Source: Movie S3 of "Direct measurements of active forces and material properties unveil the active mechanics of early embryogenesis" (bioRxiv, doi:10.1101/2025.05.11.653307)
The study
The authors press an adhesive-coated fluorescent bead on a flexible cantilever onto the epithelium (epiblast) of live early quail embryos cultured outside the egg, and pull it within the tissue plane to measure tissue mechanics.

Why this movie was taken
To compare linear sweeps between conditions. Rows: control (38°C), 30°C, 21°C, and HU (hydroxyurea, which blocks cell division, given with the apoptosis inhibitor Q-VD-OPh from 3 h before imaging). Columns: 2.5X view of the embryo; 10X view around the bead; the same 10X view registered to keep the bead fixed; and flow streamlines around the bead, computed by image velocimetry, with the bead as a black disc (background colour probably speed; not stated). Cyan: bead. Gray: fluorescent reporter, membrane GFP or tdTomato-Myosin (which one is not stated). In these assays the stage holding the cantilever moves at 150 µm/h for up to 2 h, then stops. Confocal; printed clock 0 to 152 min, about 2 min per frame. Scale bars 1000 µm (2.5X) and 200 µm (10X).

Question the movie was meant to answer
Do temperature and blocking cell division affect tissue movement, in the embryo and around the bead, and if so how?

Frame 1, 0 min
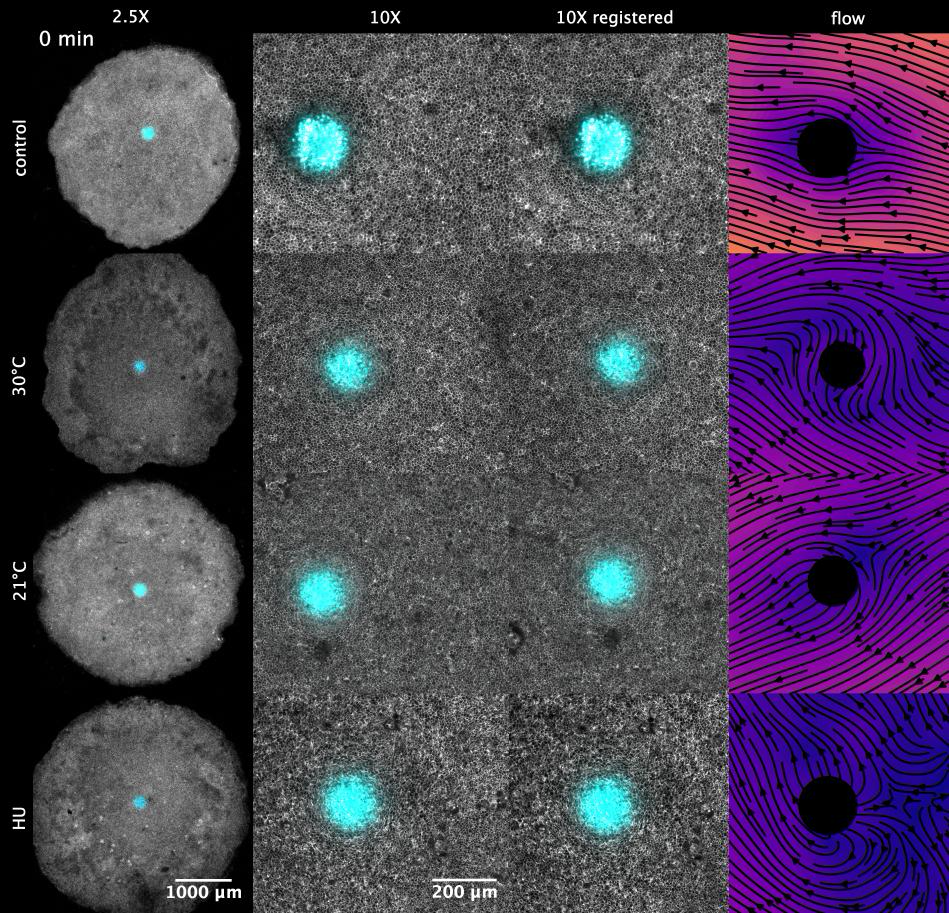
The system is the early quail epiblast, a continuous epithelial sheet spread as a disc about 3.3–3.8 mm across, with a bead glued near the middle of each. Its cells are held together by adherens junctions and tensed by cortical actomyosin. In other work on avian epiblast, rounding and dividing cells weaken contact with neighbours and let others intercalate, so division probably makes the sheet more fluid, although how far fluidity depends on it is debated (PMC7511600). Pulling the bead asks whether cells move along with it, resist elastically or rearrange to let it through. Cooling should slow myosin turnover, metabolism and the cell cycle together, whereas HU targets division more selectively, with Q-VD-OPh limiting the death it would cause.

At the start all four sheets are intact: small, tightly packed cells reach up to the beads without a visible tear, most clearly in control and at 30°C. The flow map belongs to the bead-fixed view, so it probably shows tissue moving relative to the bead. In control this relative flow already runs in one coherent direction, slower beside the bead if the map shows speed. In the other three it is probably weaker and less uniform, curling near the bead, most clearly at 30°C and in HU. One frame cannot separate bead-driven flow from the embryo's own movements or measurement noise, nor show rearrangement or division.

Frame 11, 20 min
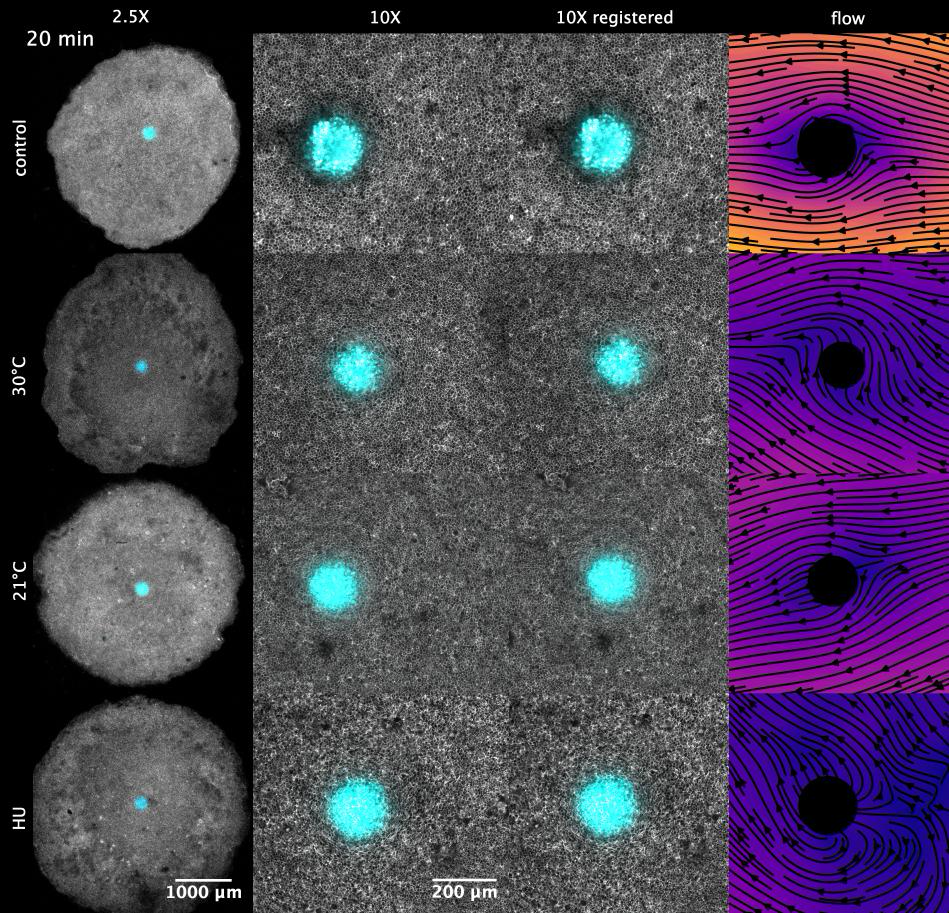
The control epiblast is yielding as its bead moves through it: cells near the bead are carried along, while those farther away increasingly lag behind. Tissue about 200 µm to the side follows at roughly half the bead's pace. Streamlines run opposite to the bead's motion, as expected for tissue velocity relative to the bead, so slow areas mark cells moving with it. The bead advances about 45 µm in the close view but only about 20 µm in the whole-embryo view. The two control views are therefore out of step, and the control rate is uncertain. The embryo's outline hardly changes.

The treated beads advance about 30 µm at 30°C, 35 µm at 21°C and 20 µm in HU, where the bead also drifts as far sideways, and relative flow stays slower, weakest in HU, where it still curls. At 30°C and 21°C it straightens somewhat. Cold tissue to the side follows at about the same fraction of its bead's pace as in control, or less, so drag does not clearly reach farther there. HU tissue follows at about two-thirds, so that sheet moves more as a block. Lost division-driven rearrangement could explain this, but differences in adhesion or the embryo's own motion could contribute. No sheet visibly tears, and individual neighbour exchanges cannot be followed here.

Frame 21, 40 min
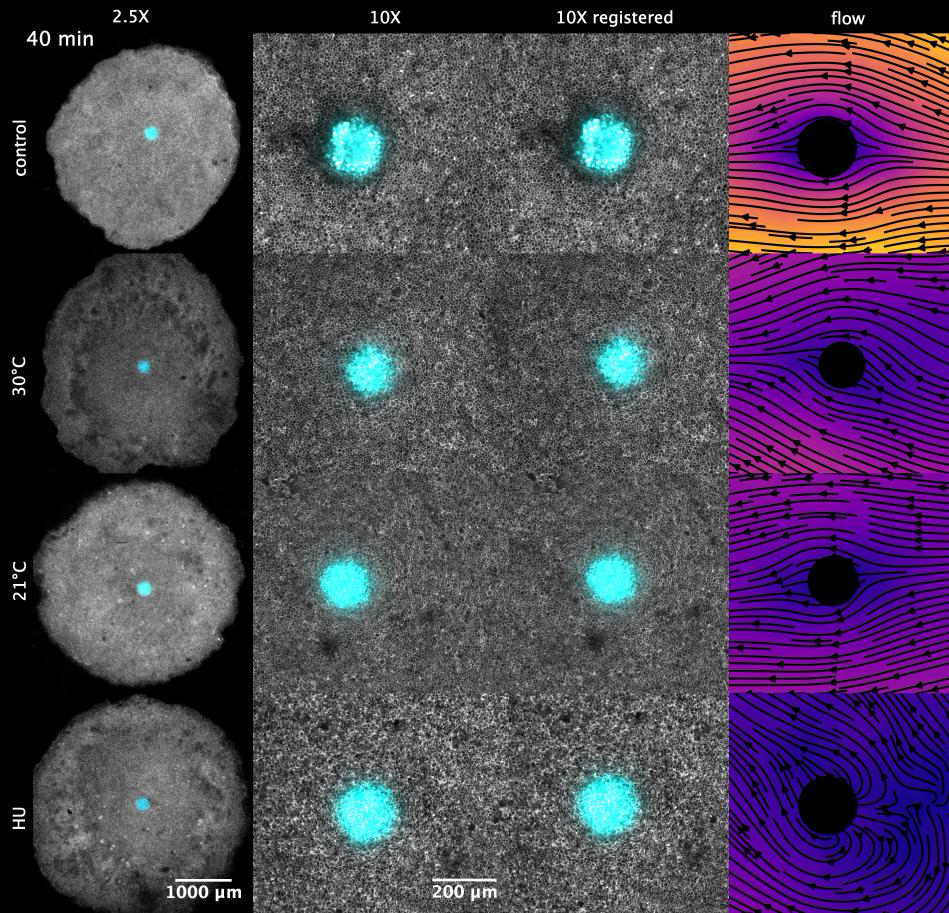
The control epiblast has settled into a steadier passage around its bead. Its tissue parts ahead of the bead and closes behind it in a nearly symmetrical pattern, with the cells alongside carried along and those farther out left behind. The bead gains about 60 µm in the close view but about 35 µm in the whole-embryo view, so it cannot be said whether it keeps pace with the stage. Junction remodelling and neighbour exchange may dissipate the load, although a sheet being steadily stretched could look similar.

At 30°C and 21°C the beads advance about 40 µm and the flow is now mostly coherent, but slower than in control. Tissue about 200 µm to the side of these beads follows at roughly 40% of their pace, no more than the half seen in control, so cooling does not visibly lengthen the reach of drag. The HU bead moves least, about 25 µm. Its relative flow stays slow and curled, and tissue to the side follows at about two-thirds of its pace, consistent with a more solid-like sheet without division. All sheets remain continuous.

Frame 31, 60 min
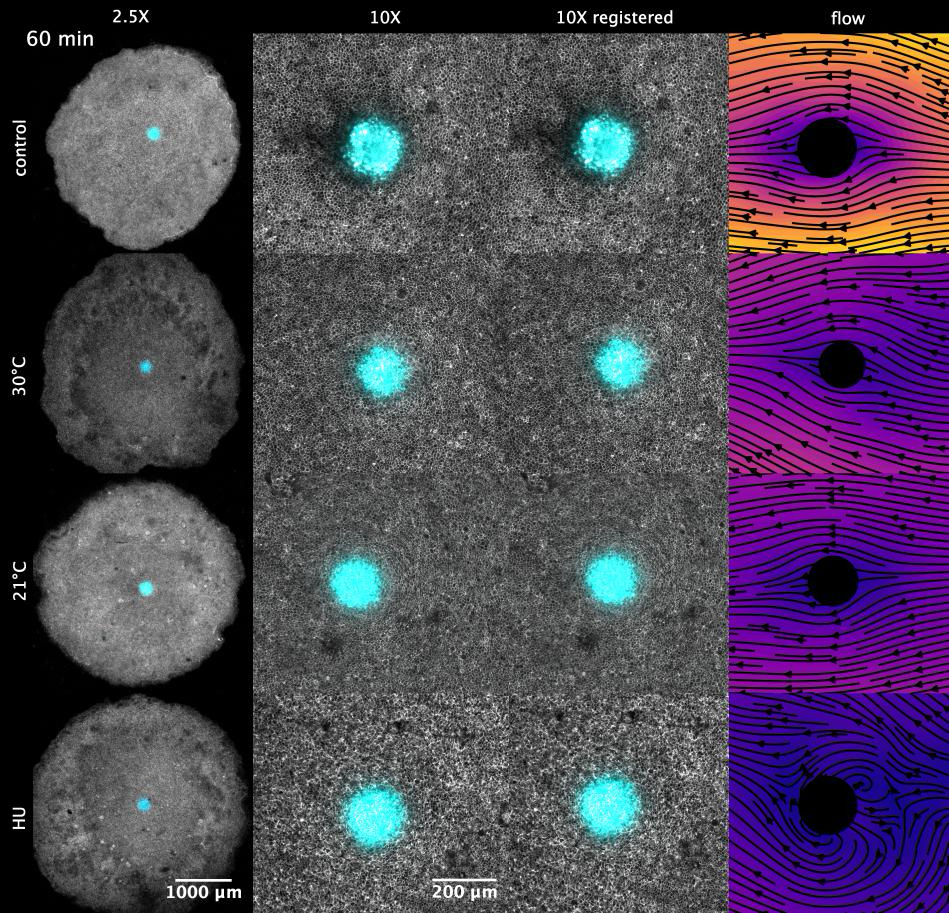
The control epiblast continues to give way without tearing. In the close view its bead moves about another 60 µm and has now travelled nearly its own diameter in total, though the whole-embryo view again shows less, about 45 µm. The flow pattern around it barely changes. Steady cell rearrangement could produce this, but so could continued stretching, and the flow alone cannot tell them apart. The control disc is also spreading: its edge has moved outward by a little over 20 µm, probably by epiboly, in which edge cells crawl over the vitelline membrane (PMC12137940).

The 30°C and 21°C epiblasts also pass their beads smoothly, slightly faster than before at 30°C. The beads gain only about 35–40 µm, and tissue 200 µm to the side still follows at 40–50% of their pace. The edge spreads about 30 µm at 30°C but only about 5 µm at 21°C.

HU tissue differs: its bead gains a little under 30 µm, yet relative flow stays slow and now curls into loops near the bead. The surroundings still largely move with it, while the loops may be residual tissue motion or noise. Its visible edge is nearly still. All three treated beads fall further behind the nominal stage travel, so their cantilevers are probably still loading.

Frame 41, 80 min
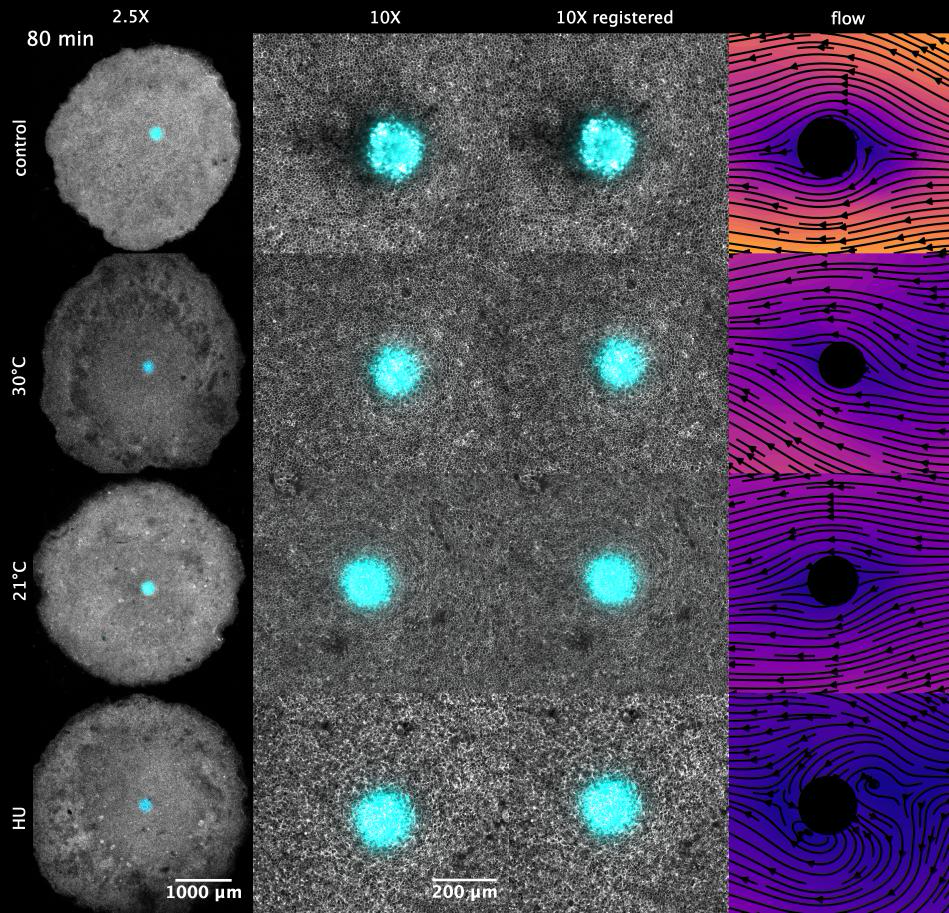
The control epiblast still lets its bead through. Relative flow dips by about a fifth late in the interval as the bead itself slows briefly, although it still gains about 65 µm in the close view (about 45 µm in the whole-embryo view). Tissue 200 µm to the side keeps following at about half the bead's pace, so the dip does not show drag reaching farther. The disc keeps spreading, its edge now about 35 µm beyond where it began.

The cold sheets change little around their beads, which gain about 40 µm at 30°C and 35 µm at 21°C, with flow still smooth. This is consistent with slow yielding against greater resistance, whether by stretching or rearrangement. At the embryo scale they part company: the 30°C edge has spread about as far as control's, the 21°C edge hardly at all.

The HU epiblast again follows its bead, which gains only about 30 µm; tissue about 200 µm to the side moves at roughly half its pace, no longer clearly more than in control. The loops near the bead persist in similar places, so they may be weak residual tissue motion rather than pure noise. Without division, cells may exchange neighbours too rarely to let the bead slip past. No sheet visibly tears.

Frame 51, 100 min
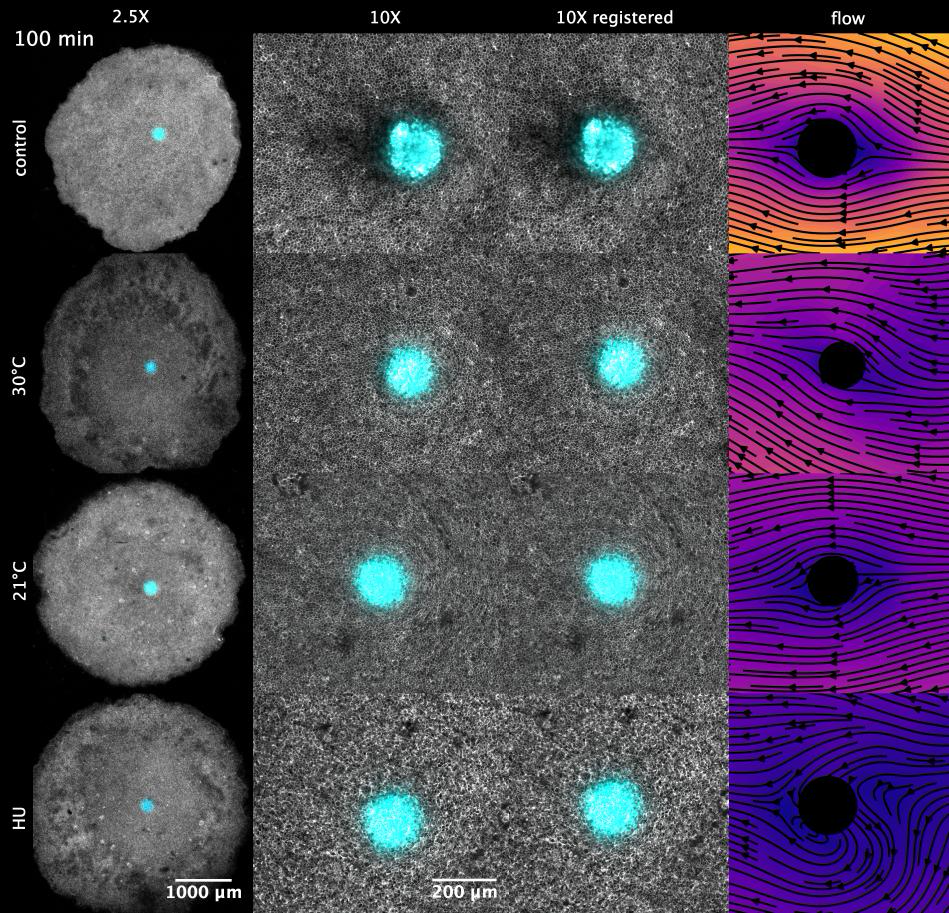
The cold epiblasts let their beads advance nearly as fast as the stage should be moving. Both beads gain a little under 45 µm against a nominal 50 µm, with smooth relative flow past them, so their cantilevers are probably loading more slowly than before, though they remain well behind the stage overall. This fits a sheet that gives way slowly under load; the flow cannot say whether its cells rearrange or simply stretch. Tissue about 200 µm to the side moves at roughly 40% of the bead's pace at 30°C and half at 21°C, much as in control.

The HU epiblast is different. Its bead again gains only about 30 µm, relative flow remains slowest, and tissue well to the side keeps up at nearly half its pace. Its cantilever is probably still loading, consistent with scarce neighbour exchange. One loop near the bead has opened, so that eddy was not a lasting tissue motion.

Control tissue still lets its bead advance about 60 µm in the close view and about 45 µm in the whole-embryo view, where its progress resembles the cold beads'. Relative flow has partly recovered from its dip. The control and 30°C discs have spread by about 40–45 µm at their edges, while the 21°C and HU edges are almost where they began. No clear tear appears.

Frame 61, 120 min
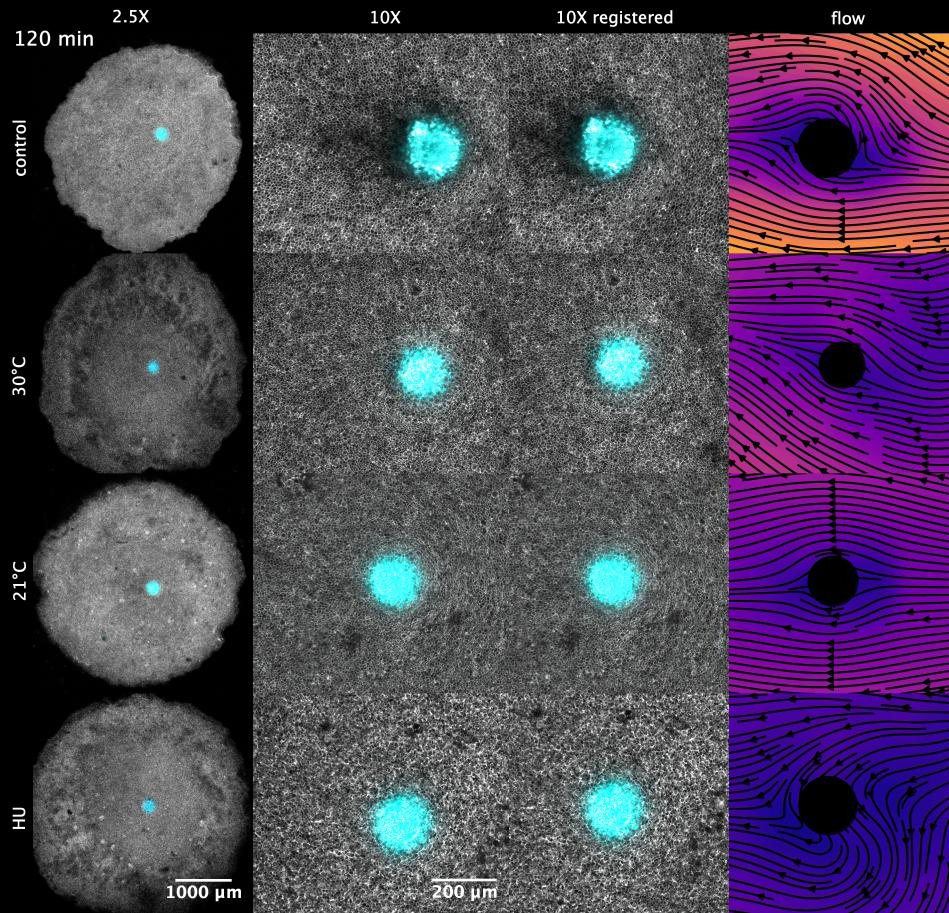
The HU epiblast still holds its bead back most as the pull reaches its planned two-hour end: the bead gains about 30 µm, against about 45 µm at 30°C and 40 µm at 21°C. HU tissue keeps its slow, curved relative flow, consistent with division-starved cells rarely exchanging neighbours. The cold tissue still passes its beads smoothly. In the authors' cell tracks of this same 21°C embryo, a small marked patch to the side and rear of the bead has changed shape under load while about 45 of its 55 neighbour pairs remain together, so much of the cold yielding is probably stretching.

The control bead gains about 60 µm in the close view, for a total near 355 µm against the stage's nominal 300. The whole-embryo view gives only about 240 µm, close to the cold beads. A mismatch in timing or source between the control views therefore explains the excess better than an extra pull by the tissue. A tracked control patch has elongated about 2.5-fold along the pull and about 15 of its 55 neighbour pairs have parted, so control cells both stretch and rearrange. Control flow slows and skews to one side of the bead late in the interval. The control disc edge has spread almost 60 µm and the 30°C edge about 50 µm, against about 10 µm or less at 21°C and in HU. No sheet clearly tears or recoils yet.

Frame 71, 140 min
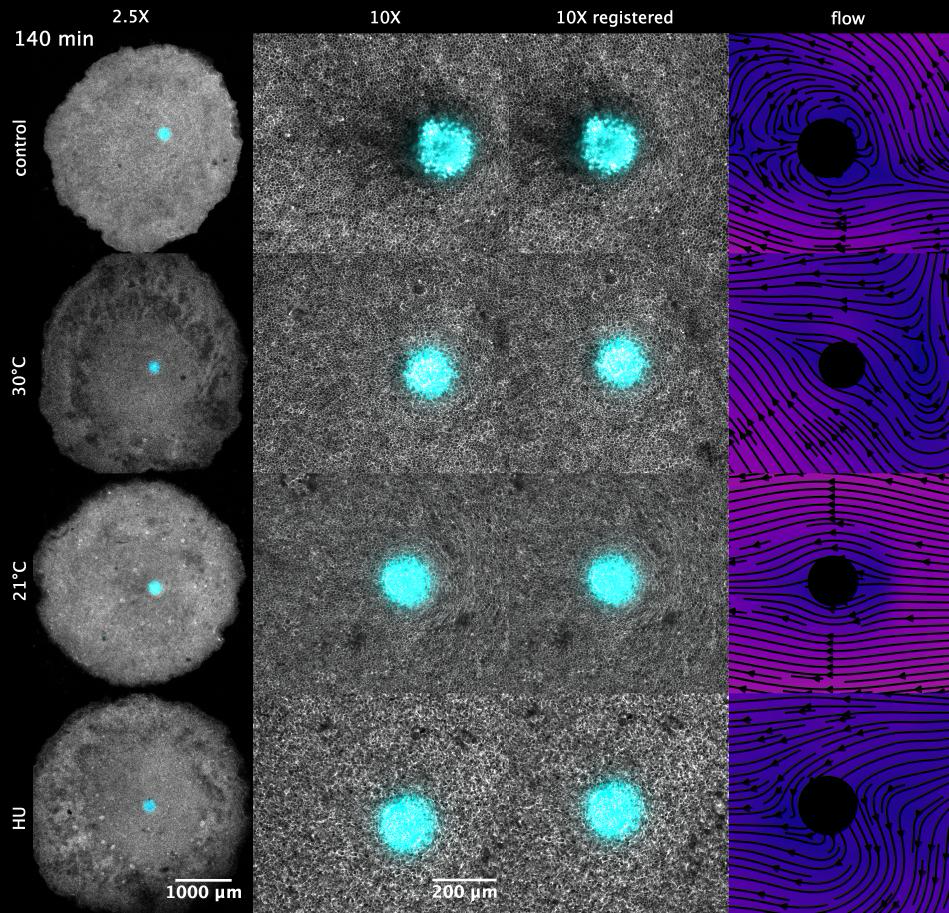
The control epiblast comes almost to rest around its bead in the close view, as expected if the pull ended near 120–130 min. The bead gains only about 35 µm, against 60 µm before, and most of that comes early. Relative flow fades steadily until only weak loops remain near the bead. The continued forward creep fits a bent cantilever straightening as the tissue gives. The absence of springback says little about stored elasticity, because the cantilever would hold the bead in place. In the whole-embryo view the same bead still advances about 50 µm at an undiminished pace, so that view cannot yet have reached the stop.

The 30°C sheet slows similarly, its bead gaining about 20 µm. HU gains a little under 20 µm with curled flow little changed, as expected if a bent cantilever still pushes on a resistant sheet.

The 21°C tissue does not slow: its bead gains nearly 40 µm at a steady pace, with smooth flow. Slow discharge of a bent cantilever should fade, so its stage is more likely still moving. Cells ahead lie in arcs around the bead, probably compressed or aligned by it. The disc edges of control and 30°C have spread further, while the 21°C edge has gained little.

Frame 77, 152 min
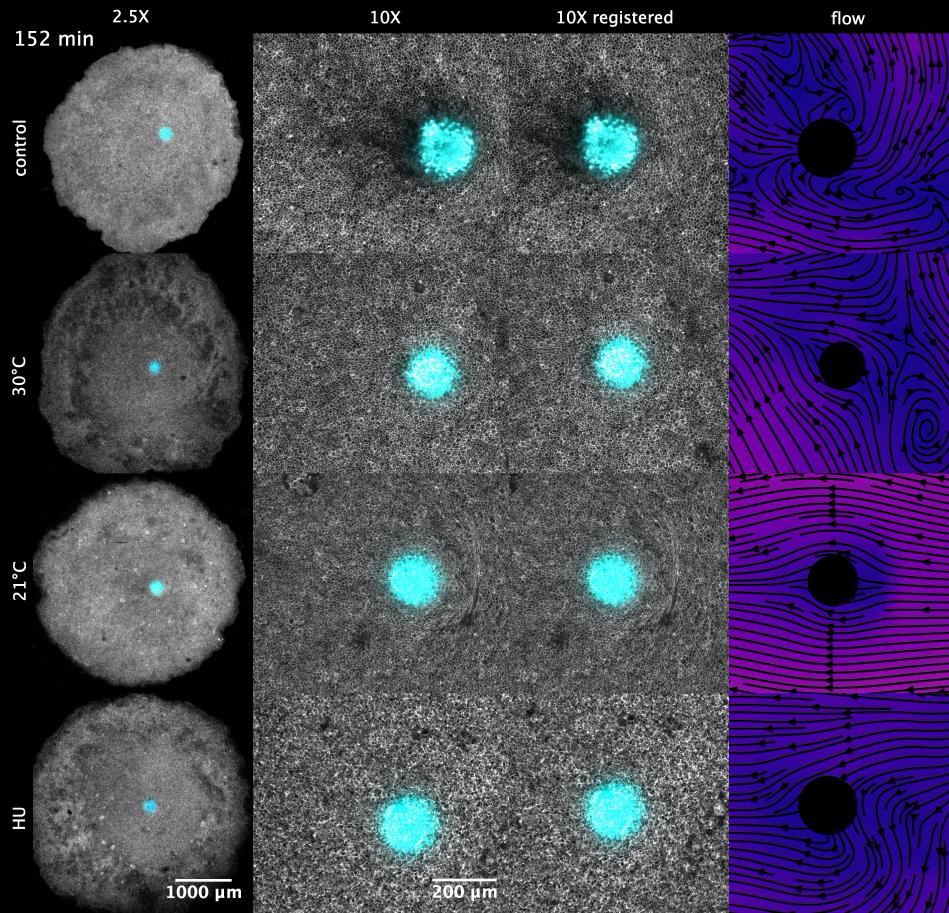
The control, 30°C and HU epiblasts have almost stopped moving with their beads in the close view, which gain only about 3–6 µm, while the 21°C sheet is still being driven. At 30°C the gain is mostly one jump of about 9 µm near 142 min, followed by a slight return, perhaps a slip of bead or cantilever. The whole-embryo control bead, out of step, is still advancing, by about 25 µm. Near the control bead, relative flow is now weak and disordered. At 30°C a loop ahead and to the side of the bead persists, probably the tissue's own slow motion showing once the bead stalls.

The HU bead stalls roughly 120 µm short of the nominal stage travel. Its cantilever may therefore stay bent against a sheet holding lasting elastic resistance, as expected with scarce neighbour exchange.

At 21°C the bead gains about 23 µm at its earlier pace, with flow unchanged, so continued stage motion seems likely. Arcs of tissue about 200 µm ahead of the bead's centre sharpen into a crease-like line, suggesting that cold cells are being compressed, perhaps into folds, faster than they can rearrange.

The discs end differently: the edge has spread about 80 µm in control and 60 µm at 30°C, about 15 µm at 21°C and not measurably in HU, so cooling to 21°C probably slows epiboly.

